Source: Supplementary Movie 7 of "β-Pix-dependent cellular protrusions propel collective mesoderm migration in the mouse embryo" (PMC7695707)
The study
The authors film living mouse embryos at about E7.5, when mesoderm cells that have left the primitive streak migrate as wings between two epithelia, the epiblast and the visceral endoderm. They compare wild-type embryos with embryos lacking β-Pix (Arhgef7), an activator of Rac1 and Cdc42, in the epiblast and its descendants.

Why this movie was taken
It shows the wild-type condition in intact tissue. It is an optical transverse section at the anterior of the mesodermal wings. Green is membrane-GFP, which outlines epiblast and mesoderm cells. A matching figure also uses Hex-GFP to mark visceral endoderm; the very bright outer band is probably this, but the movie's description does not say so. Single panel, no labels, clock or scale bar. Rendered confocal sections are projected over a stated thickness of 12 (unit garbled, presumably µm). Images every 5 min for a stated 3 h; the file has 34 frames.

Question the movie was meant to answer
How do wild-type mesoderm cells and their borders with the epiblast and visceral endoderm look, and what changes there over time?

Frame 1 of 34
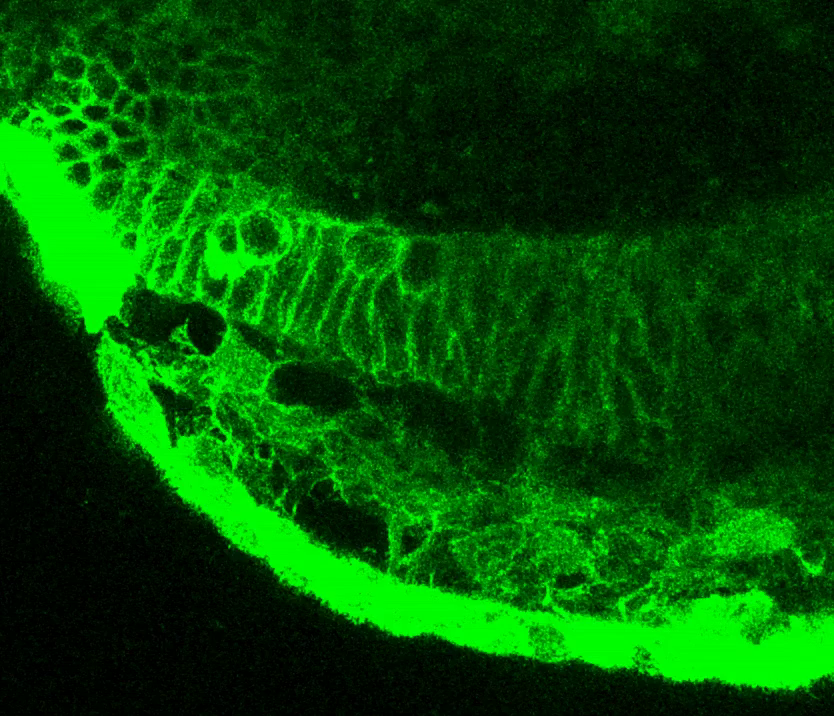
Three layers lie side by side at the front of the mesodermal wing. The epiblast is a pseudostratified epithelium whose tall cells, outlined by membrane-GFP, span from the central cavity to a basal side facing the mesoderm. Large rounded cells near its cavity-facing surface are probably in or near mitosis, since epiblast nuclei normally move apically to divide. The very bright outer layer is visceral endoderm, probably carrying Hex-GFP as well; its saturation hides cell borders and any fine mesoderm contacts against it.

Between these epithelia, mesoderm cells form a loose mesh, joined by thin processes and separated by unlabelled spaces, presumably fluid or matrix. Some broad cell bodies border these spaces, and fine extensions reach toward the endoderm, while much of the epiblast's basal side is separated from the mesoderm by gaps. At one end the mesh tapers out and endoderm appears to abut epiblast directly, possibly ground the wing has yet to enter.

In migrating cells generally, Rac1 and Cdc42 drive actin-based protrusion, and β-Pix helps activate them. This wild-type embryo sets the baseline: how mesoderm cells extend, hold neighbours and meet each epithelium. One frame cannot show whether these processes are advancing, retracting or stable.

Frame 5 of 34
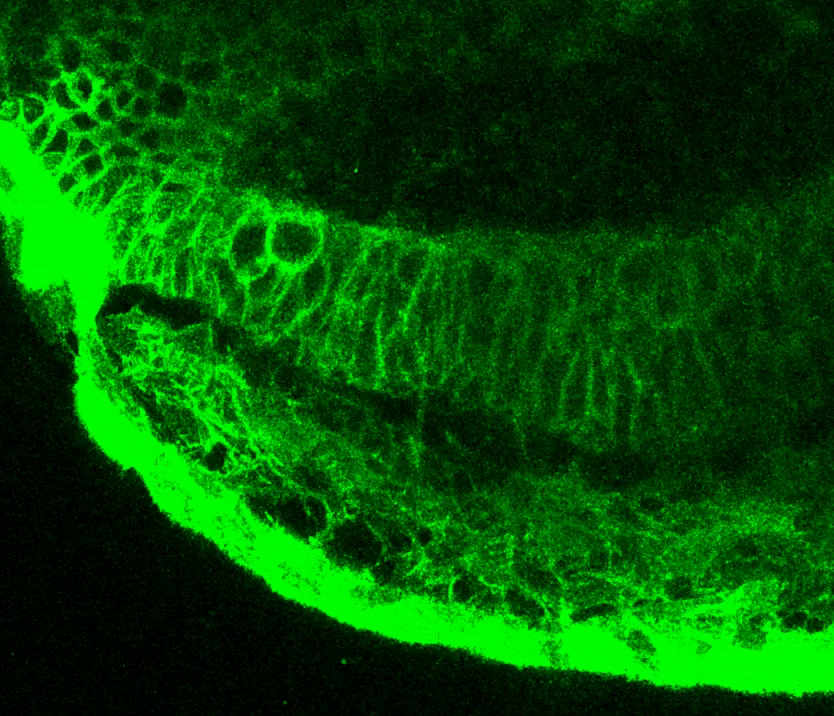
Mesoderm cells at the tip of the wing have rearranged within about 20 minutes, without passing the point where endoderm abuts epiblast. Membrane-rich processes first spread into the rounded spaces at the tip, and the broad cell body between those spaces lost its distinct outline. The cells now form a denser meshwork, with many processes running roughly along the endoderm. The separate spaces beneath the epiblast have given way to a more continuous cleft, crossed farther back by a few thin strands. Toward the endoderm, strands have grown across the largest space and divided it into smaller pockets. Such rapid turnover fits actin-driven protrusion and retraction, probably with Rac1 and Cdc42 involved, though neither is reported here.

In the epiblast, two large rounded cells now sit side by side near the cavity. One was already round five minutes ago and has kept its size while its neighbour rounded beside it, so they are probably two cells in or near mitosis rather than new daughters. Epiblast outlines also changed abruptly, so some differences may reflect a shift in the optical plane; the tip's changes cannot yet be read as net forward migration.

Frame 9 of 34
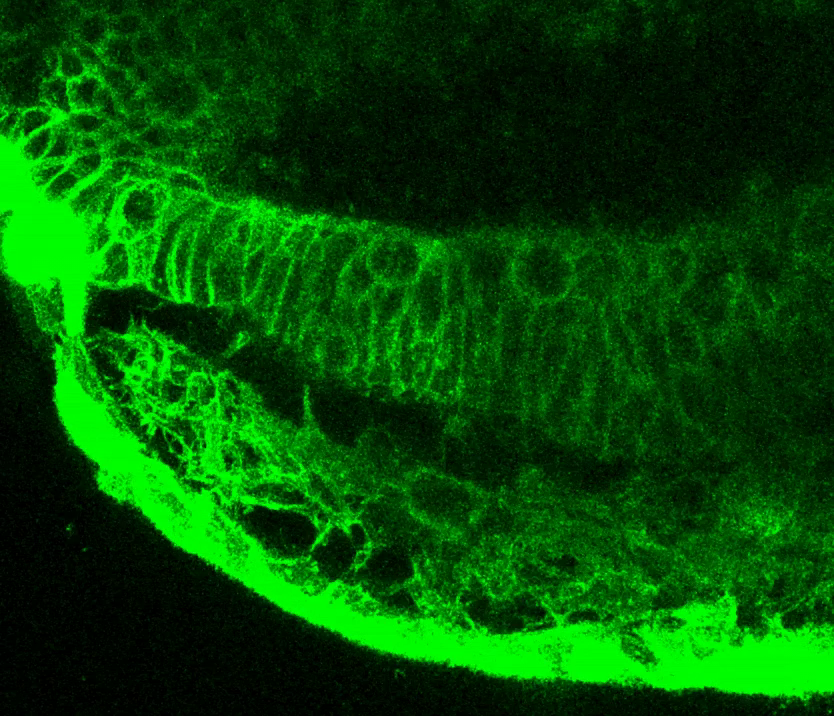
Mesoderm cells keep remodelling their contacts with both epithelia while the wing tip makes no visible advance. The cleft beneath the epiblast has widened near the tip, exposing a smoother basal epiblast edge. Across it, mesoderm cells send slender processes: one now tapers toward the epiblast without touching it, and a strand that spanned the cleft five minutes earlier is reduced to an isolated piece. At the tip itself, a hair-thin filament now runs between the epiblast's basal surface and two short mesoderm spikes, almost or just linking them. Contact is therefore probably sparse and transient, though strands could also leave the optical section.

Toward the endoderm, two large dark spaces persist while the strand between them thickens, branches and forms a small loop. Remodelling cell processes thus coexist with longer-lived spaces, presumably extracellular, although the membrane label alone cannot exclude cell interiors. Tip cells form a more open mesh of branches and loops, consistent with continuing actin-driven protrusion.

The paired round epiblast cells are gone, and others appear elsewhere near the cavity. Mitotic turnover could explain this, but tissue drift prevents tracing a division.

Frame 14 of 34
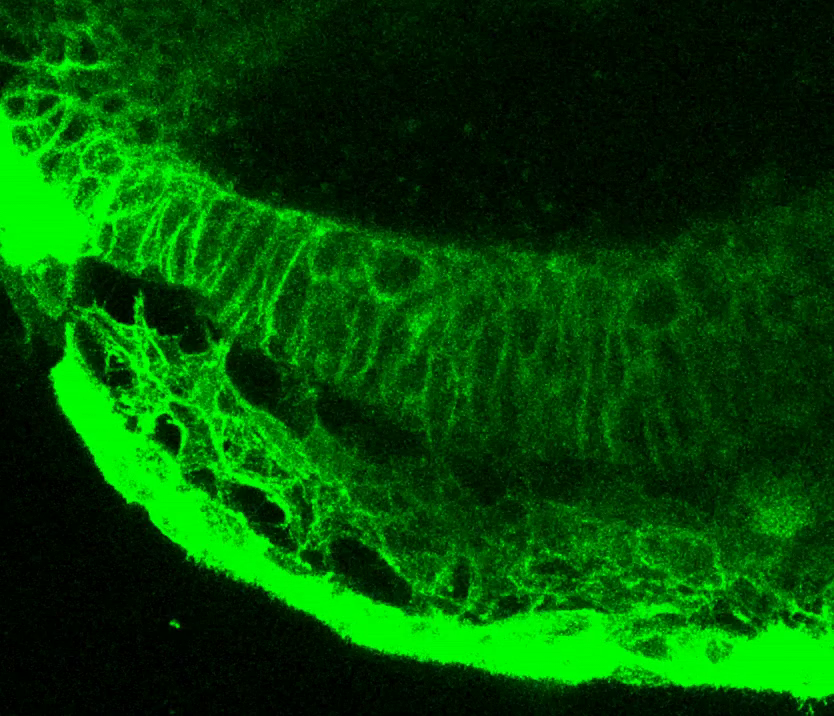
Mesoderm cells have built a contact across the cleft to the epiblast that has held for about 10 minutes. A process tapering toward the epiblast appeared where only an isolated strand had been visible, then reached the basal epiblast and became a broad-based bridge that still divides the cleft. The strand was therefore probably part of a process lying partly outside the section, and not every contact is as transient as I suggested. Thinner ones are: at the tip, a hair-thin link spanned the cleft about 20 minutes ago and was gone five minutes later, and the slender process farther back lengthened until it bent onto the epiblast, then vanished within five minutes. Such selective stabilisation would fit adhesion or matrix anchorage, though neither is labelled.

The cleft has widened further at the tip, where cells raised a new thin spike into it within the last five minutes. Their fine mesh coarsened into thicker strands around larger spaces along the endoderm. The bright endodermal link to the epiblast has also broken up, so drift through the section may contribute. Processes now reach that junction, but none visibly passes it.

One epiblast cell near the cavity stayed large and round for about 10 minutes and then lost that outline, probably around mitosis.

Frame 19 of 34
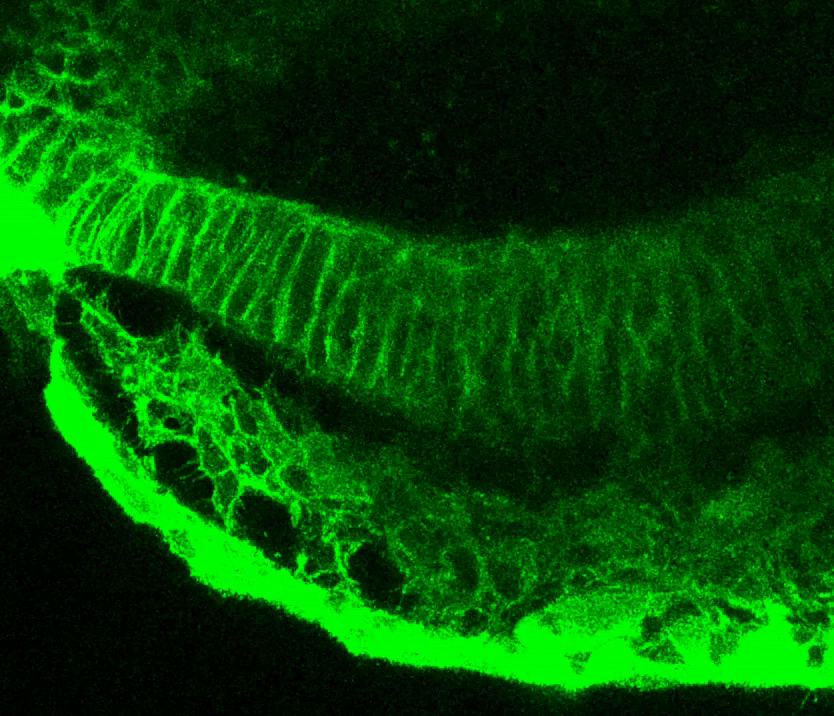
Mesoderm cells keep their bridge to the epiblast, but within about five minutes it has thinned to a faint, narrow link. The bridge had first broadened into a cell-body-like mass that met the basal epiblast. Now an almost continuous cleft separates the layers, with short spikes left on the mesoderm side. Finer contacts were briefer. About 20 minutes ago, spikes from the tip reached or nearly reached the epiblast beside the junction and were withdrawn within about 10 minutes, and a slender strand farther back crossed the cleft for no more than about 10 minutes. This suggests that thin processes probe and withdraw while a broad contact lasts longer, although loss from the section is also possible.

Tip cells also draw away from the endoderm: separate gaps have merged into a long space, while fine processes still reach across it farther back. There, strands between larger spaces crossed, then widened into a sheet-like partition, consistent with protrusive remodelling. The tip tapers toward the endoderm–epiblast junction but does not pass it.

One round epiblast cell persisted near the cavity for about 15 minutes, then vanished. This would fit mitotic rounding, but no daughters are resolved.

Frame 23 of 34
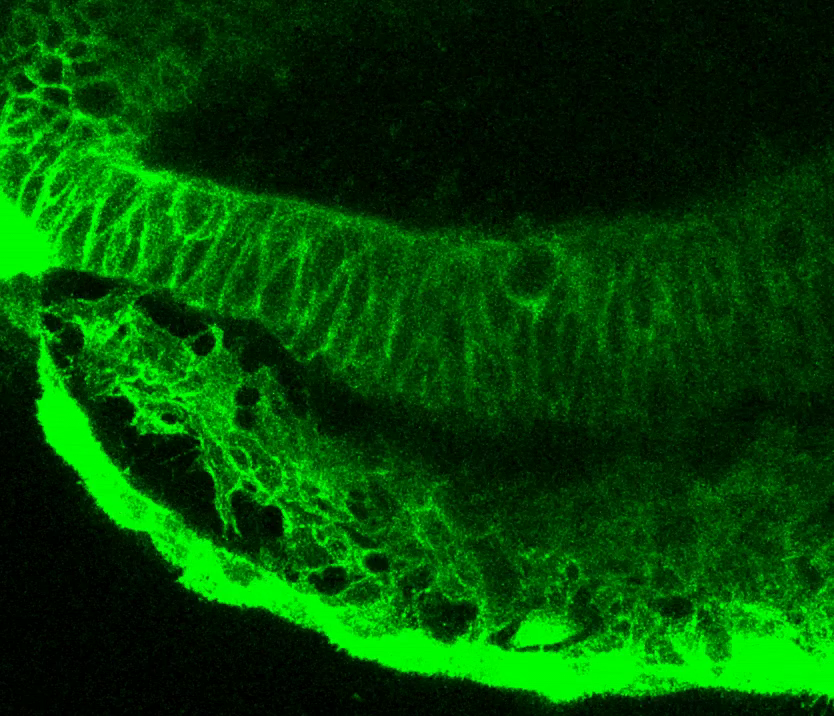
Mesoderm cells near the tip renew their contact with the epiblast within about five minutes of its thinning, then keep changing its form. A broad contact narrows to a tether, then several thin strands cross the cleft. Now a membrane-rich process meets the basal epiblast near the tip, while a neighbouring one ends in the cleft. In other mouse embryos, mesoderm cells likewise extend and retract long processes several times before the cell body moves [PMC6450669].

Toward the endoderm, a strand grows out between two spaces and thickens until it nearly or fully spans the gap. It then shortens within the last five minutes to a thick stub on the mesoderm edge, so the spaces merge. Unlabelled space along the endoderm has about doubled in 20 minutes. Hair-thin filaments remain, and farther back a forked process points toward the endoderm without touching it. This fits protrusion followed by retraction, probably actin-driven, although a shift in the section could contribute. The tip still does not visibly pass the endoderm–epiblast junction.

Two epiblast cells round up near the cavity. The newer one keeps a basal tail, as mitotic cells often do in pseudostratified epithelia, which strengthens the mitotic reading, though no division is resolved.

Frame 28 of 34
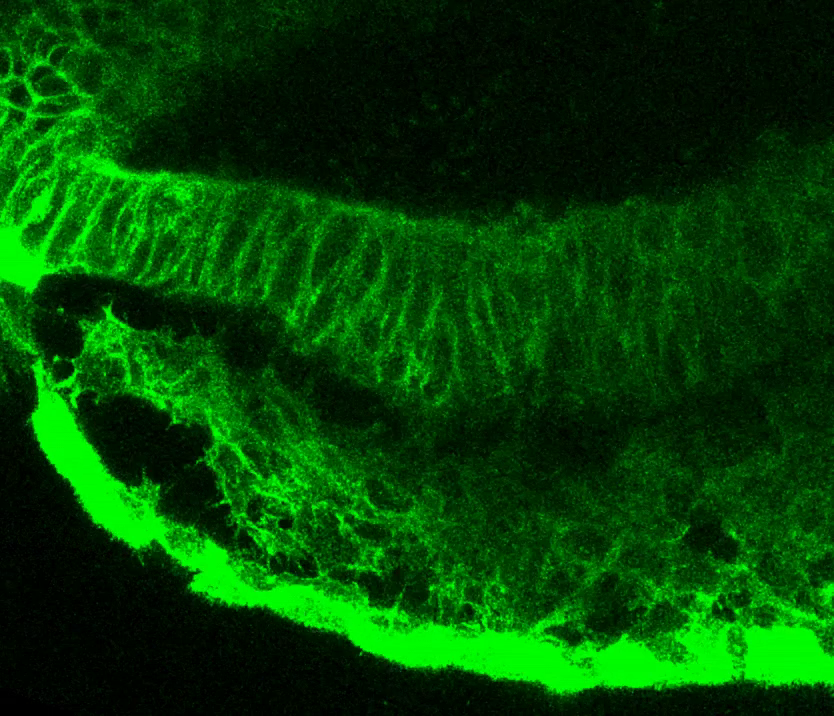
Mesoderm cells at the tip loosen from both epithelia while still probing across the gaps. On the epiblast side, the process near the tip thinned to a hair-like tether and lost its contact within about 10 minutes. A hair-thin strand farther back crossed only about five minutes ago. The cleft is now continuous, with only short spikes.

Toward the endoderm, the stub left by the retracted strand extended again, unevenly, over about 15 minutes until it nearly spanned the space. It then shortened abruptly, leaving a membrane-rich fragment close to the endoderm at the end of a hair-thin, broken thread that led back to the stub. Such a thread would fit a retraction fibre. Now thread and stub are gone and the spaces have merged, while a tuft rises from the endoderm's inner face about where the fragment lay. The tuft may therefore include mesoderm membrane left attached there, though endodermal protrusion is also possible.

Slender processes joined the tip to the endoderm–epiblast junction until about five minutes ago. Now the tip is blunt, held to the endoderm by a small looped tether, so reaching the junction has not produced lasting advance.

The tailed round epiblast cell vanished within about 10 minutes, without visible daughters. The other round cell gave way within five minutes to two smaller adjoining outlines, a possible division.

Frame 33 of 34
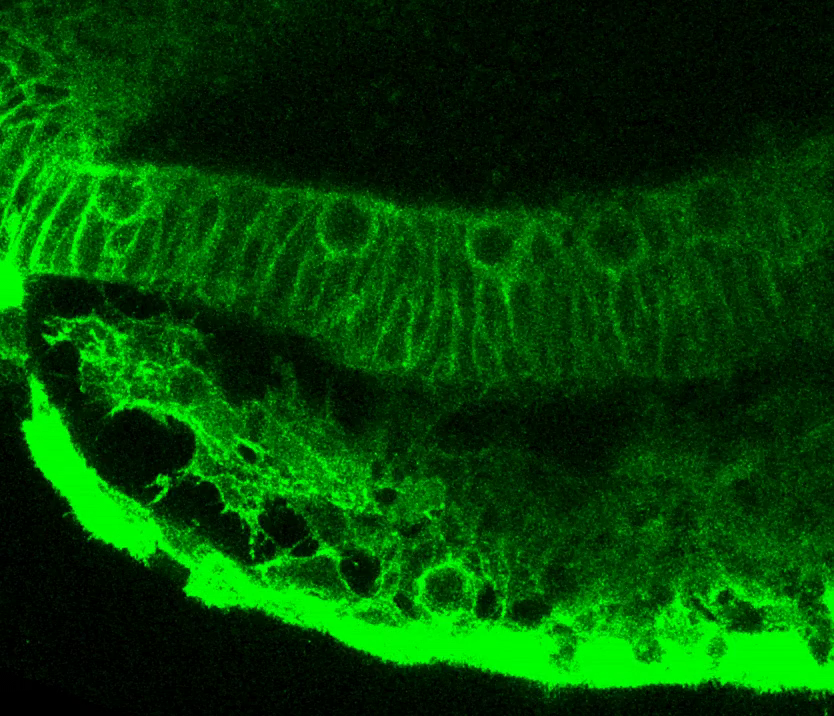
Mesoderm cells at the tip resume reaching forward and re-link, mostly by hair-thin strands, to both epithelia. Within about five minutes, the blunt tip sends processes toward the endoderm–epiblast junction; the looped tether is lost, and a branched tip now lies closer to the junction without passing it. Fine strands again cross the epiblast cleft; one clearly spanned it five minutes ago and is now fainter.

The endodermal tuft acts as a repeated contact site. A thin mesoderm strand already reached its base about 20 minutes ago. The tuft then grew taller and split into finger-like processes, and a second thin strand met it about 10 minutes ago. That bridge is gone, leaving a forked process in the gap and a thick, arched mesoderm edge. The tuft's cell of origin is unresolved.

At least four epiblast cells are now rounded near the cavity, at least one having stayed round for about 15 minutes. One cell beside the endoderm, probably mesoderm, has also rounded within 10 minutes. Mitosis is likely, though a section shift may have exposed some cells and no division is resolved.

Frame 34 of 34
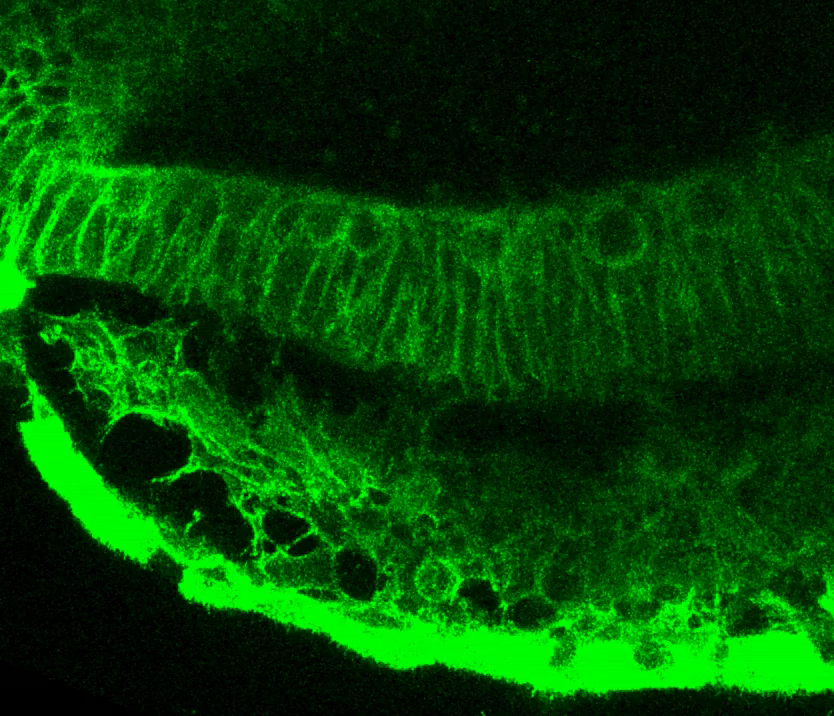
Mesoderm cells end the movie still exchanging short-lived links with both epithelia, and the wing tip has not passed the endoderm–epiblast junction. Toward the endoderm, the forked process is replaced within five minutes by a single tapering spike from the mesoderm edge. A separate hooked filament stands on the endoderm side, perhaps a retraction remnant or a process partly outside the section. Farther back, thin struts now sharply frame the spaces. On the epiblast side, a fine spike rises near the tip and comes close to the basal surface. Across the movie, thin contacts turn over in minutes, one broad contact with epiblast held for about 40 minutes, and the spaces along the endoderm grew several-fold. This is consistent with probing rather than steady advance here.

In the epiblast, one large round cell gives way to two adjacent outlines sharing a bright border. Each is about three-quarters of its diameter, close to what halving the volume predicts, so this is the best candidate yet for a division. Two other round cells fade or vanish, one persists, and the round cell beside the endoderm looks smaller and fainter; a section shift could explain much of this.

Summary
In this wild-type embryo, mesoderm cells move between two epithelia as a connected mesh, extending fine processes that touch, release and touch again. At 0 min the mesh lies between columnar epiblast and bright visceral endoderm, around separate spaces. By about 20–40 min it has become densely branched at the tip, and a more continuous cleft separates it from epiblast. Hair-thin links across that cleft appear and vanish within about 5–10 min. One broad bridge forms by about 55 min, thins to a faint link at 90 min and is broad again at 95 min; it then narrows to tethers, and the cleft is open by 135 min. Fine strands cross again by about 155 min. Toward endoderm, spaces are first subdivided, then merge and are repartitioned by tethers and struts. Their total area near the tip grows roughly four- to sixfold between 65 and 165 min. The tip changes from tapered to blunt to branched but never visibly passes the endoderm–epiblast junction. Epiblast stays columnar while rounded, probably mitotic cells come and go near the cavity; one pair of outlines at the end fits a division. The turnover fits actin-driven protrusion, probably involving Rac1 and Cdc42, although neither was imaged. Tissue drift limits cell tracking, and because each view projects a thickness, some apparent contacts could be overlaps in depth.

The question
The movie answers this partly. Wild-type mesoderm cells form a branched, loosely packed network with many thin processes (frames 9, 19, 34). Their border with epiblast becomes a mostly open cleft beneath a fairly smooth basal surface, crossed by sparse contacts: hair-thin ones that last minutes (frames 10, 11, 32) and one broad bridge that lasts about 40 min (frames 12–20). Their border with endoderm is more irregular: tethers and gaps alternate, and the spaces enlarge near the tip (frames 19, 28, 34). In other mouse embryos, mesoderm cells also point fewer filopodia at the epiblast than at the visceral endoderm [PMC6450669]. Saturated endoderm hides its contacts here, but the study's closer wild-type movie shows thin mesoderm processes at that border. Drift obscures cell identity and net migration. In the study's mutant movie the cells look packed without such wide spaces, but that embryo was cut in another plane, so β-Pix's role cannot be judged from this movie alone.

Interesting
First, spaces along the endoderm merge and enlarge. Fluid or matrix could be accumulating, or cells could be withdrawing from endoderm; culture effects or section drift are alternatives, and the bright endoderm band narrows in section at the same time. Confidence is high that the spaces grow in this view, but moderate that the tissue itself opened. Extracellular dye, hyaluronan and laminin staining, and volumetric imaging of several embryos would test this.

Second, membrane-rich pieces stand in the endoderm-side gap (frames 27 and 34). The first lay close to endoderm at the end of a hair-thin, broken thread from a shortening mesoderm process, and a tuft then stood on endoderm at that place and met mesoderm strands again (frames 28–31). Mesoderm cells may leave retraction remnants on endoderm, or endoderm may extend processes itself. Confidence is low to moderate, because connections could lie outside the section. Mosaic two-colour membrane labels and fast 3D imaging would identify their origin.

Third, the tip probes near the endoderm–epiblast junction for 165 min without visibly crossing it. Close apposition of the epithelia, basement membrane or local signals could restrain it, or it may simply need more time. Confidence is high that no crossing is visible, but low that a barrier exists. Longer tracked 3D imaging, matrix staining and local junction ablation would help.

